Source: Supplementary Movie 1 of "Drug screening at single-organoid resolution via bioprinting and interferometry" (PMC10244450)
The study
The authors bioprint human breast cancer cell lines in thin layers of Matrigel in 96-well glass-bottom plates, let them form 3D clusters (organoids) for three days, add drugs, and follow single organoids by high-speed live cell interferometry, a label-free method that measures the phase shift of transmitted light and converts it to dry biomass.

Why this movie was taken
It is a vehicle control, MCF-7 organoids in medium with 1% DMSO and no drug. There is one panel, a single field of view with a 40x objective, at one focal plane. There is no dye or fluorescent marker: colour shows dry mass density, from 0 (dark blue) through white to 6 pg/µm² (dark red). Objects out of focus do not give reliable mass values. The printed clock runs from 6.00 to 47.94 hr; in the paper, imaging starts 6 h after treatment. Frames are typically about 10 min apart. Scale bar 20 µm.

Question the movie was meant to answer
Without drug, what happens to the size, mass density and position of individual MCF-7 organoids over time, and do they all behave alike?

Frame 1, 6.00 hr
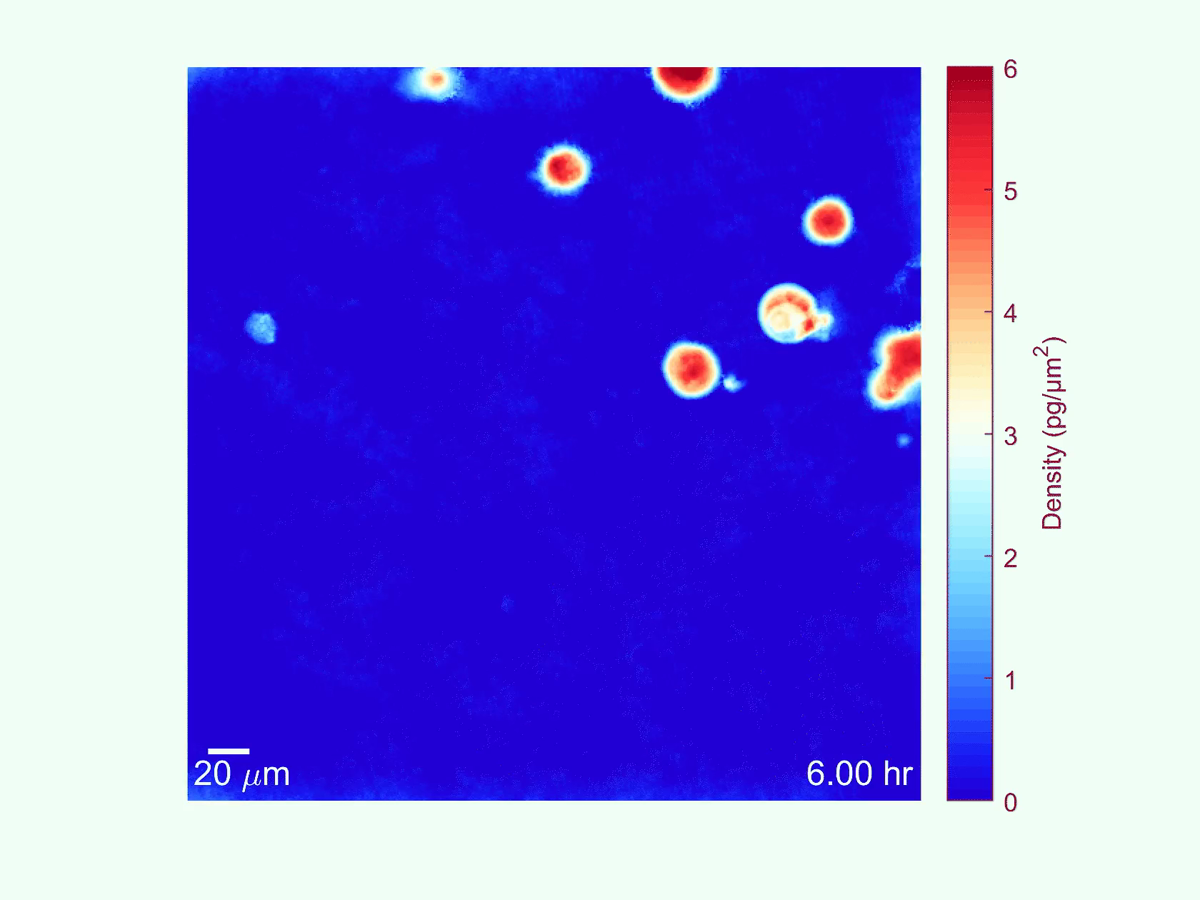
MCF-7 cells are estrogen receptor-positive luminal breast cancer cells that keep their E-cadherin, so in Matrigel they adhere tightly and grow as compact, rounded clusters instead of invading as single cells. Each cluster gains dry mass, mostly protein, when synthesis outpaces turnover, and gains cells by division. Mass per area reflects both how thick the cluster is and how concentrated its contents are. With only 1% DMSO present, the movie tests how growth, shape and position vary between organoids without drug, the baseline for judging any drug effect.

At 6 h, about three days after printing, the organoids are still small and well separated. The compact ones are roughly 25 µm across, probably only a few cells each, and their mass density peaks near 5 pg/µm² at the centre and falls toward the edge, as expected for a solid, rounded body. They already differ. One has a pale interior of about 3 pg/µm² bordered by a denser crescent, with a small body against its side. A large vacuole or a fluid-filled space could look like this; a true lumen would be unusual, because parental MCF-7 cells lack CEACAM1 and fail to form lumens in 3D culture [PMC3276115]. Its neighbour at the field edge is two-lobed, perhaps two clusters in contact. The faint small bodies could be single cells, fragments or out-of-focus material; a still frame cannot show which organoids are growing.

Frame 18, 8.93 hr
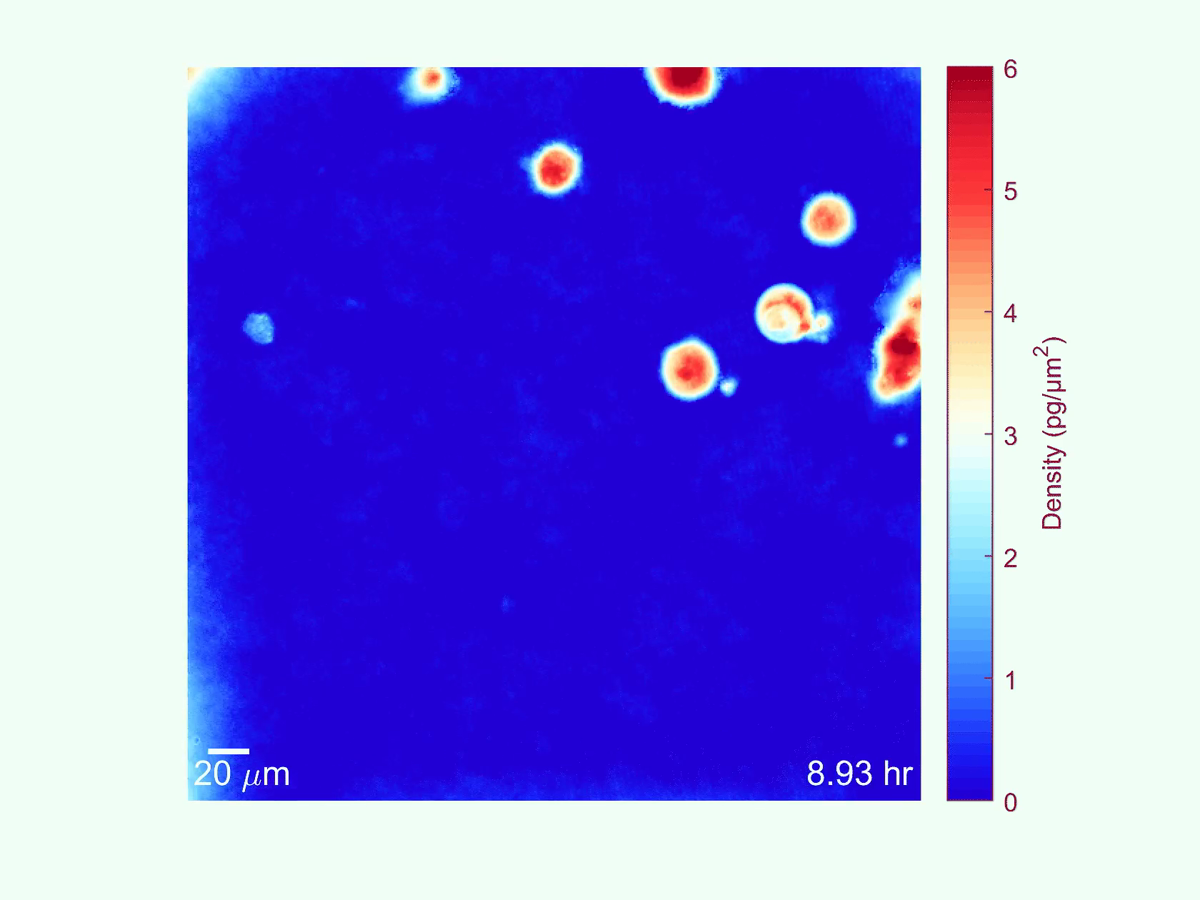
The organoids remodel far more visibly than they grow. MCF-7 cells typically double in more than a day, so three hours should add only several percent to dry mass, and the middle organoid's summed mass does rise about 6% as its diameter widens by roughly 1 µm, only a few times the frame-to-frame noise. The most active group is the cluster at the field edge. A second dense body comes into view beside it by about 7 h, with a gap between them, and by 8.93 h the two signals are continuous while the lobes have rearranged. This supports contact between neighbouring clusters, probably by cell movement and E-cadherin adhesion, though overlap in depth is possible and both are cut off by the edge.

The isolated organoids stay rounded and almost in place. The rightmost one broadens slightly as its central density falls from about 5 to 4.5 pg/µm²; flattening or a focus change fits better than mass loss. The uppermost complete organoid shifts a few micrometres relative to the others, its outline briefly pointed. The pale-centred organoid keeps its dense crescent, so that internal structure persists for hours.

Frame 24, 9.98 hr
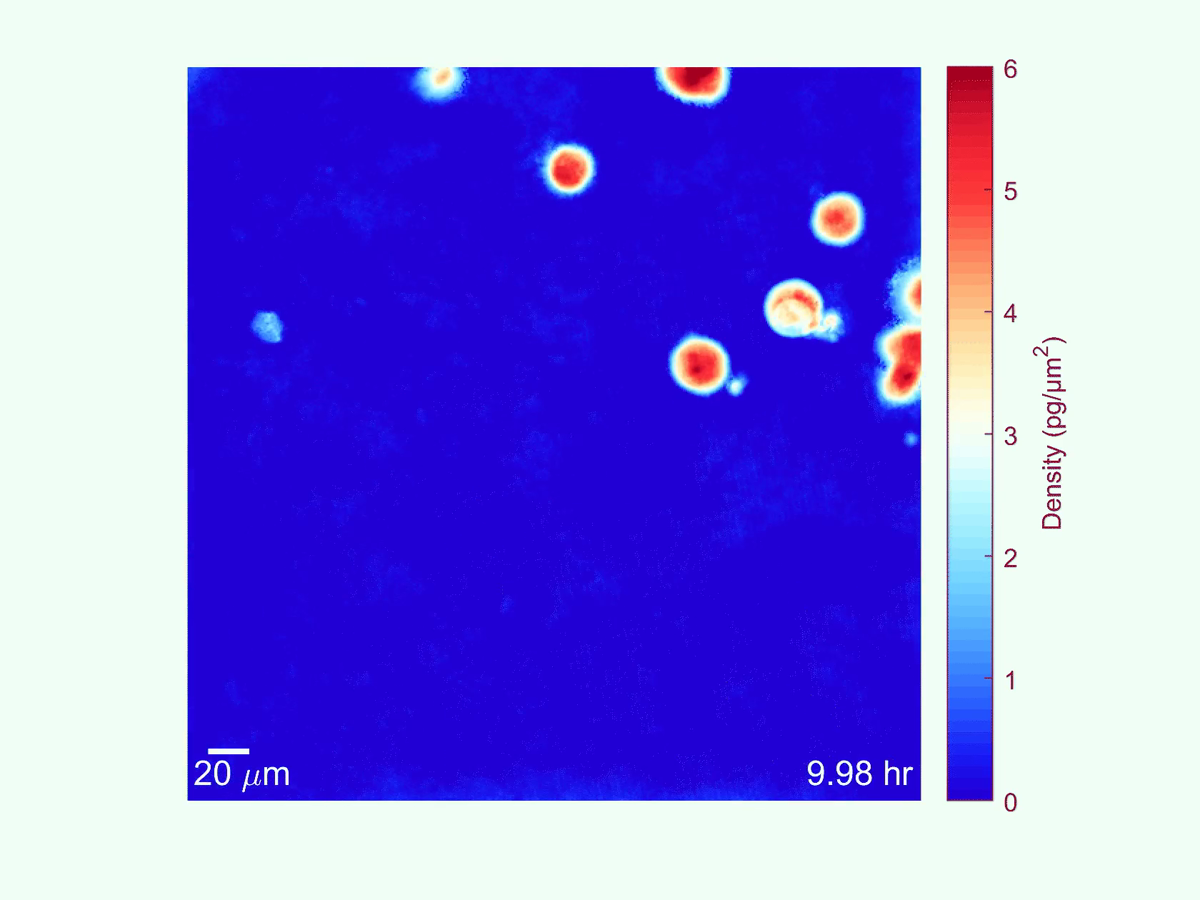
The organoids keep rearranging their cells, with no growth resolvable in an hour. At the field edge, the dense body and the two-lobed cluster, continuous at 8.93 hr, are separated again by a low-density gap from about 9.8 hr. That weakens my earlier reading of stable contact: they probably touched loosely or only overlapped in depth, whereas firm E-cadherin junctions should have held them together. The two lobes below stay joined, more like a cohesive cluster.

Most organoids shift together by about 5 µm, including the faint bodies, so this is field drift, not migration. The uppermost complete organoid moves perhaps 2 µm beyond that and smooths its irregular outline, consistent with surface protrusion and retraction.

In the pale-centred organoid, the dense crescent now lies mostly on the side away from the middle organoid, suggesting internal cell movement or slight rotation around the possible lumen. The rightmost organoid regains a central density near 5 pg/µm², so its earlier dip was shape or focus, not mass loss.

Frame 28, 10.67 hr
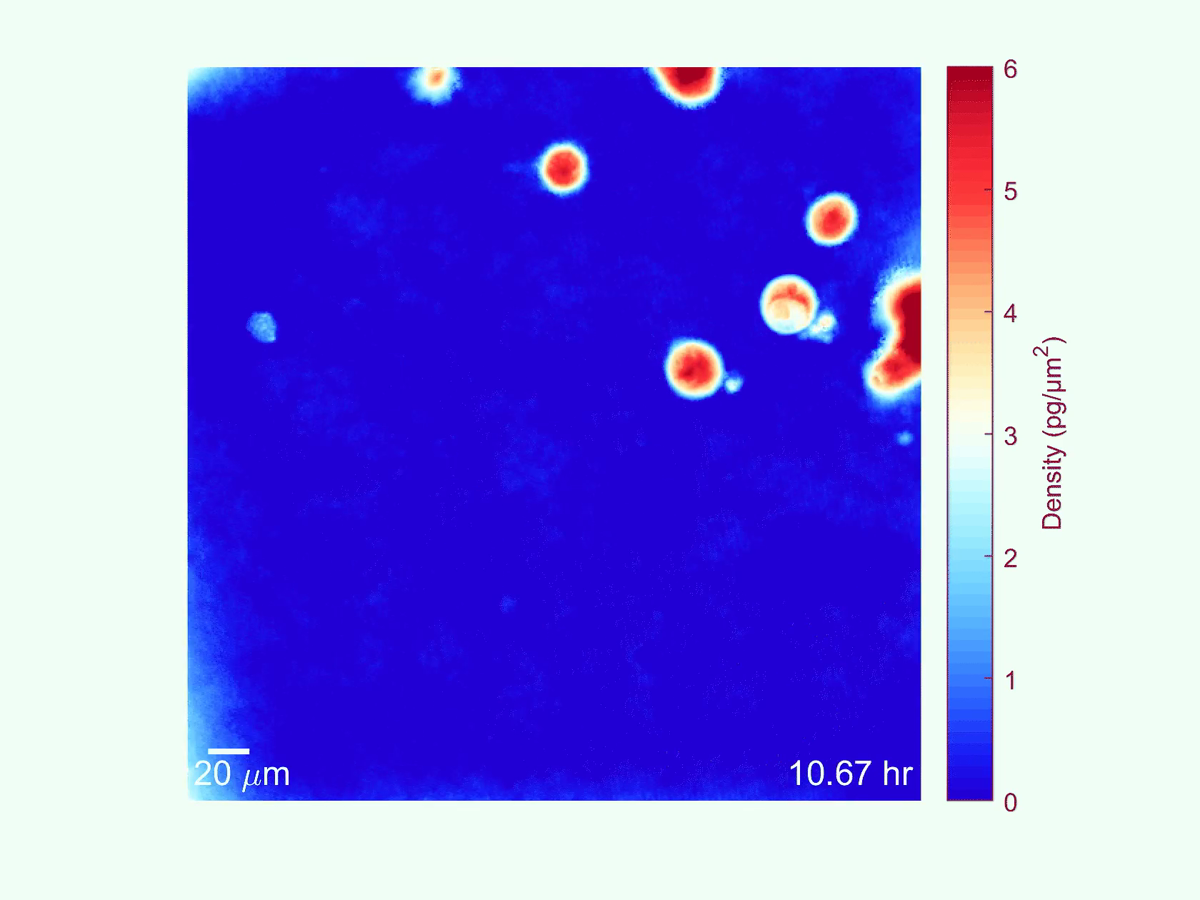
The edge group comes together again, which fits loosely associated clusters that touch, part and touch, each probably driven by cell movement. The upper body and the two-lobed cluster close their gap by about 10.5 hr and form one continuous mass at 10.67 hr. Much of it now reads at or above 6 pg/µm², but most of that rise came in the last 10 minutes, far too fast for biosynthesis. Drift of 2–3 µm brings more of the group into view, and the background also rises at the opposite edge, so neither mass gain nor true fusion is established.

In the pale-centred organoid, the dense material now forms an arch over a paler compartment facing the middle organoid. This supports cells shifting around a lumen or vacuole, though tilt could contribute. The two organoids also edge about 2–3 µm apart, beyond the drift. The rightmost isolated organoid narrows slightly as its centre densifies, consistent with rounding up or a focus change. Forty minutes is too short for growth to show, but since 6 h the middle and uppermost complete organoids have each gained roughly 10% in summed mass, while the pale-centred one has not changed.

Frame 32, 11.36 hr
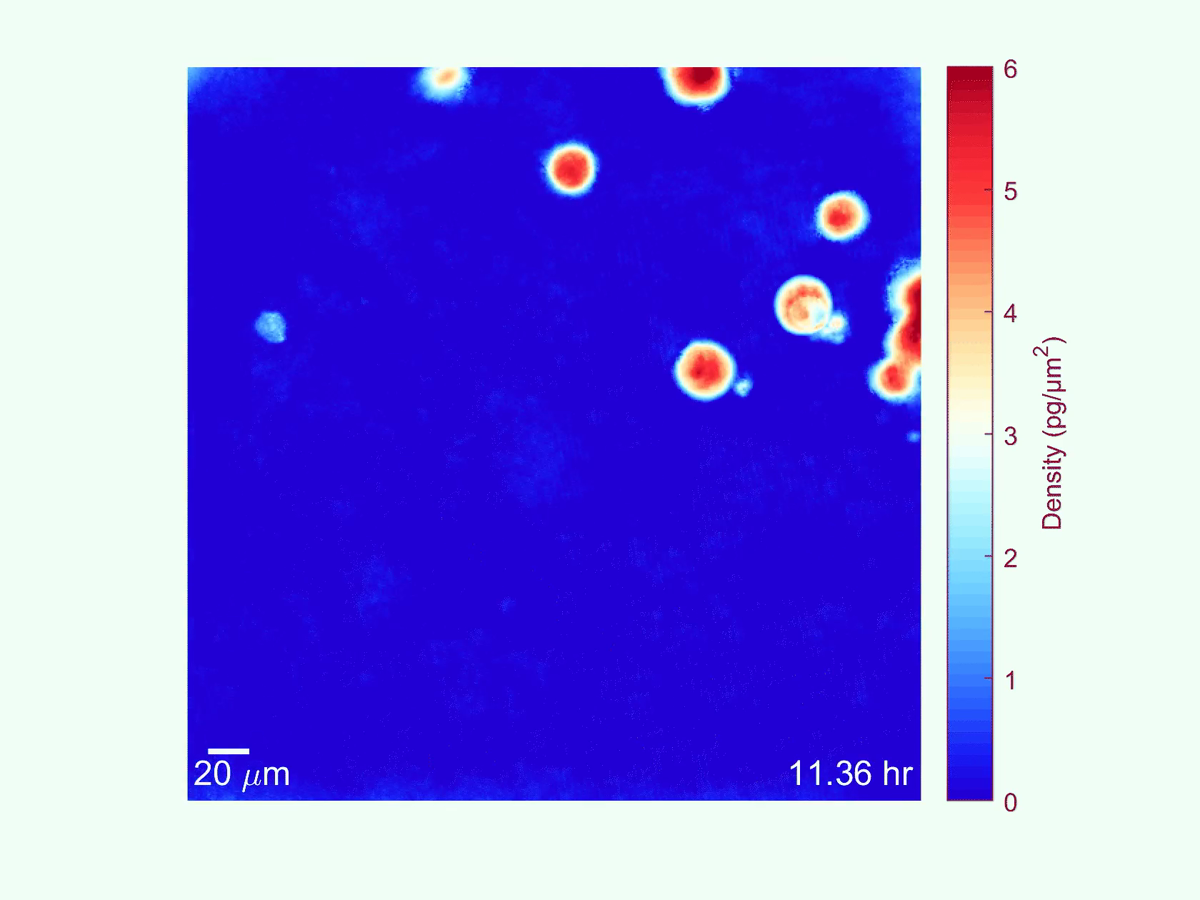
The pale-centred organoid is still reorganising inside a nearly constant outline. At 10.67 hr its dense material arched over a pale compartment facing the middle organoid; now it curves round most of the body, and the palest part lies toward the small side body. Cells turning or shifting around a fluid-filled space could do this within 40 minutes, though tilt or a focus change remains possible. The organoid also moves about 3 µm beyond the shared 4 µm drift, bringing its edge closer to the side body.

In the edge group, the lower lobe dims, then re-forms as a rounder body with a dense centre, set off by a clearer constriction but still joined. That suggests cells rounding up within a loose cluster; nothing here shows division. The rest of the group no longer reads uniformly above 6 pg/µm², so the rise at 10.67 hr was not lasting mass gain; background and drift probably contributed. The middle and uppermost complete organoids keep their size and density, as expected when growth of about 2% per hour adds little more than 1% in this time.

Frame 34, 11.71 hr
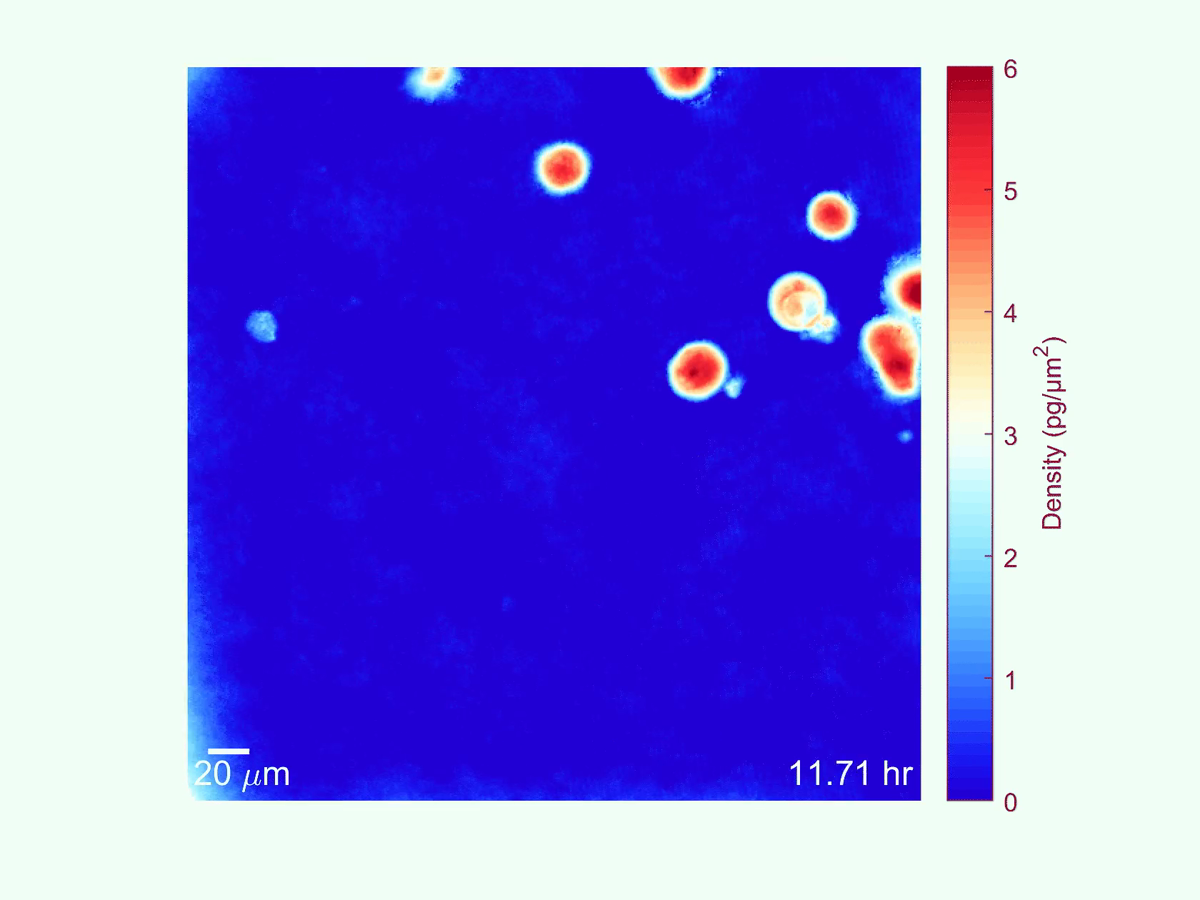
The loose edge group parts again, and the same place gives way: the upper dense body separates from the two-lobed cluster below. The lobes form a continuous chain until 11.53 hr, and within the next 10 minutes a low-density gap opens. Meanwhile the lower pair stays joined but appears to pivot by roughly 45°, its lower lobe ending toward the field edge. A repeated break at one interface beside a persistent bond favours two clusters meeting loosely, with firmer adhesion, probably E-cadherin junctions, within the lower one. Rolling in depth could also contribute.

The pale-centred organoid keeps its outline, but its crescent falls toward 4 pg/µm² and a rounded inner compartment is more clearly bordered, as expected if a lumen or vacuole turns into view; tilt or focus remains possible. The uppermost complete organoid broadens and pales slightly while the rightmost isolated one rounds and densifies. These opposite changes suggest individual shape changes or depth differences rather than growth. The shared 4 µm shift is drift again.

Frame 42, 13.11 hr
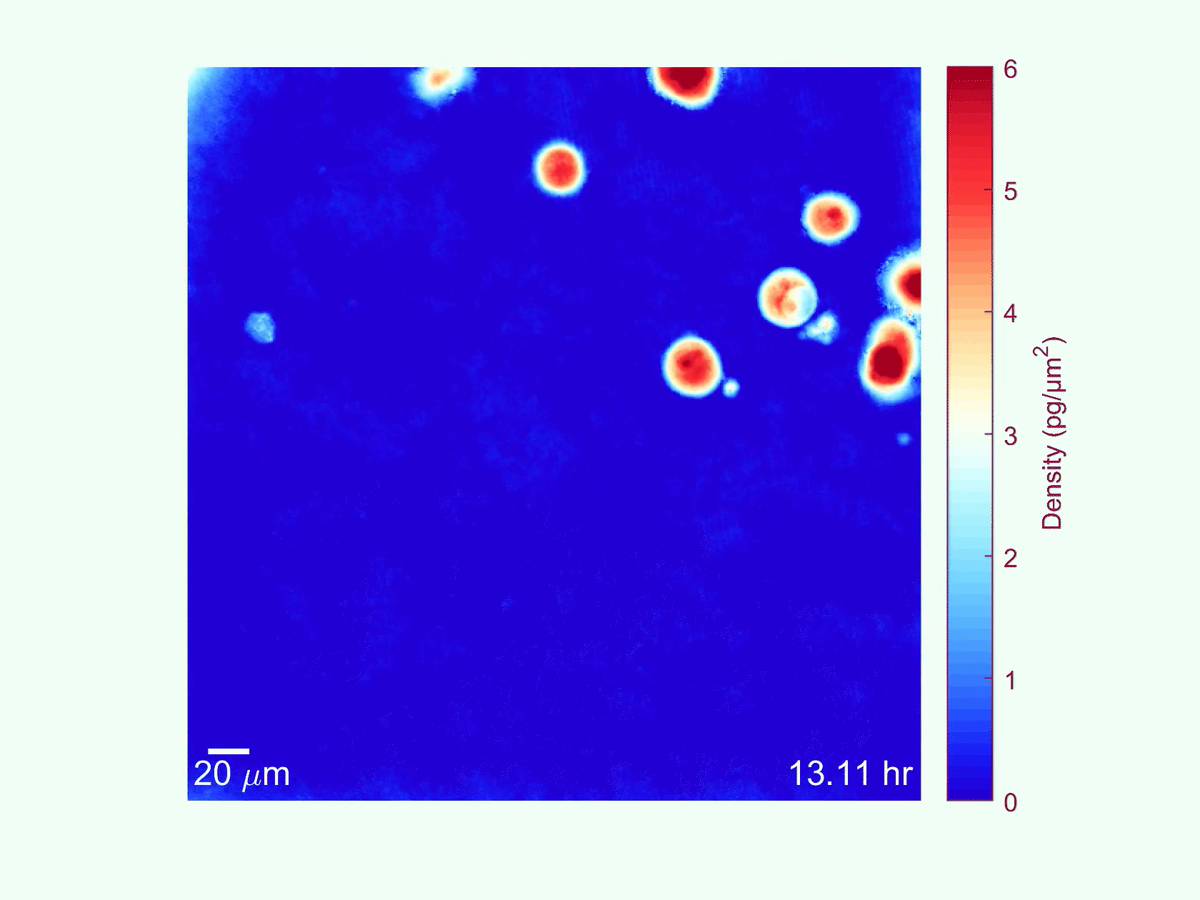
The pale-centred organoid pulls away from the small body at its side. It moves about 5 µm, mostly after 12.8 hr, and only partly toward the middle organoid, while the side body stays almost in place and shared drift is minimal. Contact was therefore weak, probably touching or overlap in depth, and the approach I described at 11.36 hr did not last. Its dense crescent now lies opposite a pale compartment facing the side body, so internal material keeps turning around a probable vacuole or fluid-filled space.

In the edge group, the lower lobes draw together by about 12.6 hr into one oval with a core at or above 6 pg/µm². Cells compacting through E-cadherin junctions could do this, as could one lobe rolling over the other and adding their thicknesses. Either is likelier than rapid synthesis. The upper body touches this cluster again and then partly separates, still fitting loose contact.

The rightmost isolated organoid broadens as its density falls to roughly 4–4.5 pg/µm² around a denser spot, probably by flattening or turning. Net growth since 6 h is now clear in two organoids: the middle and the uppermost complete ones have each gained about 16% in summed mass, a pace that would double them in 30–35 hours, whereas the pale-centred one has stayed near 2.1 ng.

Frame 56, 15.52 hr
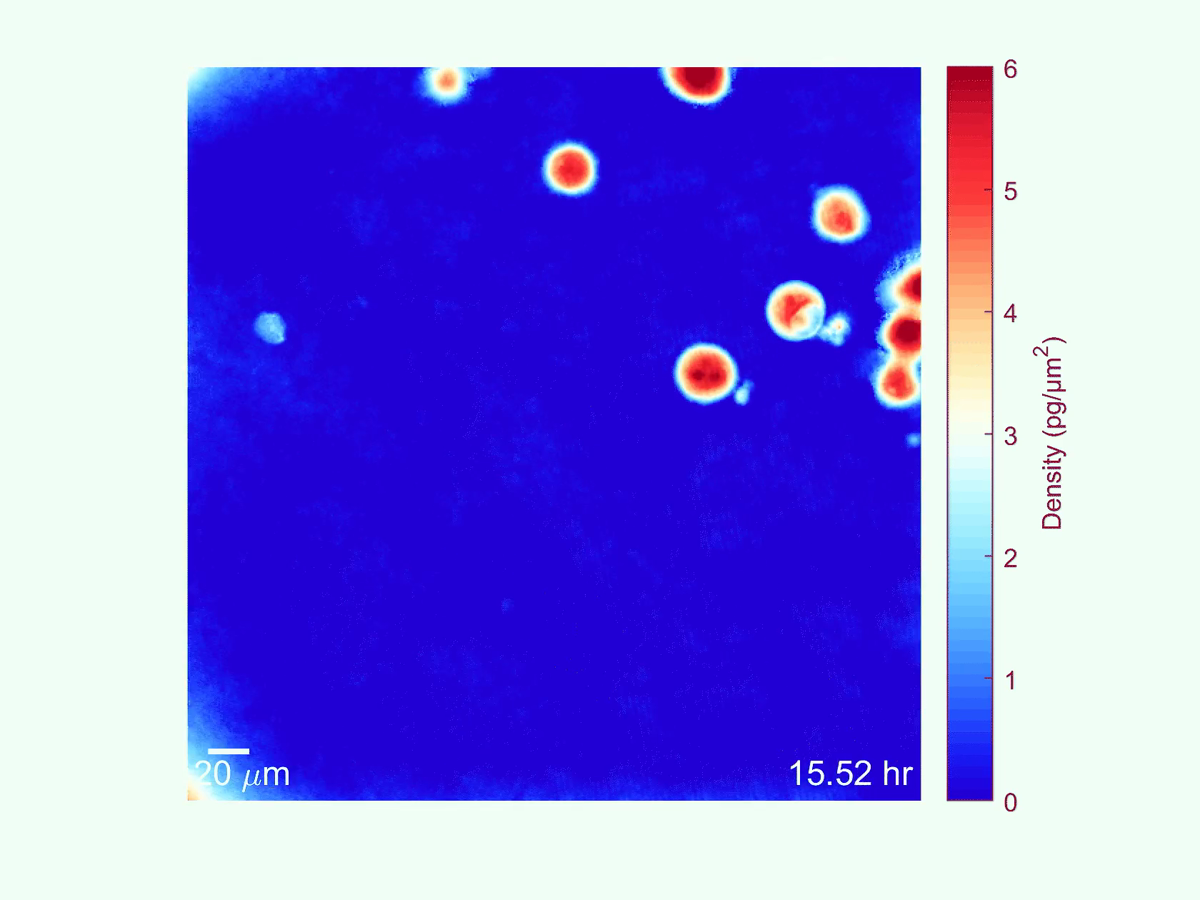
The lower edge cluster opens out again, so its compact oval was a reversible arrangement. It holds a core at or above 6 pg/µm² until 14.31 hr, then shows two lobes by 14.66 hr that round up by 15.18 hr but stay joined. This weakens my 12.6 hr reading of junction-driven compaction: one lobe rolling over the other, adding thickness, then swinging back fits better. Division can't be inferred, since two lobes were there before. The upper body now touches them in a three-part chain.

The pale-centred organoid's retreat was brief. It moves about 4 µm back toward the side body within 20 minutes and settles beside it, about 6 µm from where it stood at 13.11 hr. Its pale compartment narrows as its central density rises above 4.5 pg/µm², yet its summed mass hardly changes, so existing material is probably moving across the interior.

The rightmost isolated organoid's long axis swings from roughly crosswise to upright, suggesting rotation or reshaping. The middle organoid ends with two dense spots instead of one, perhaps stacked cells or nuclei. It is now about 29 µm across and has gained a little over 20% in summed mass since 6 h, so it is growing steadily through all this rearrangement.

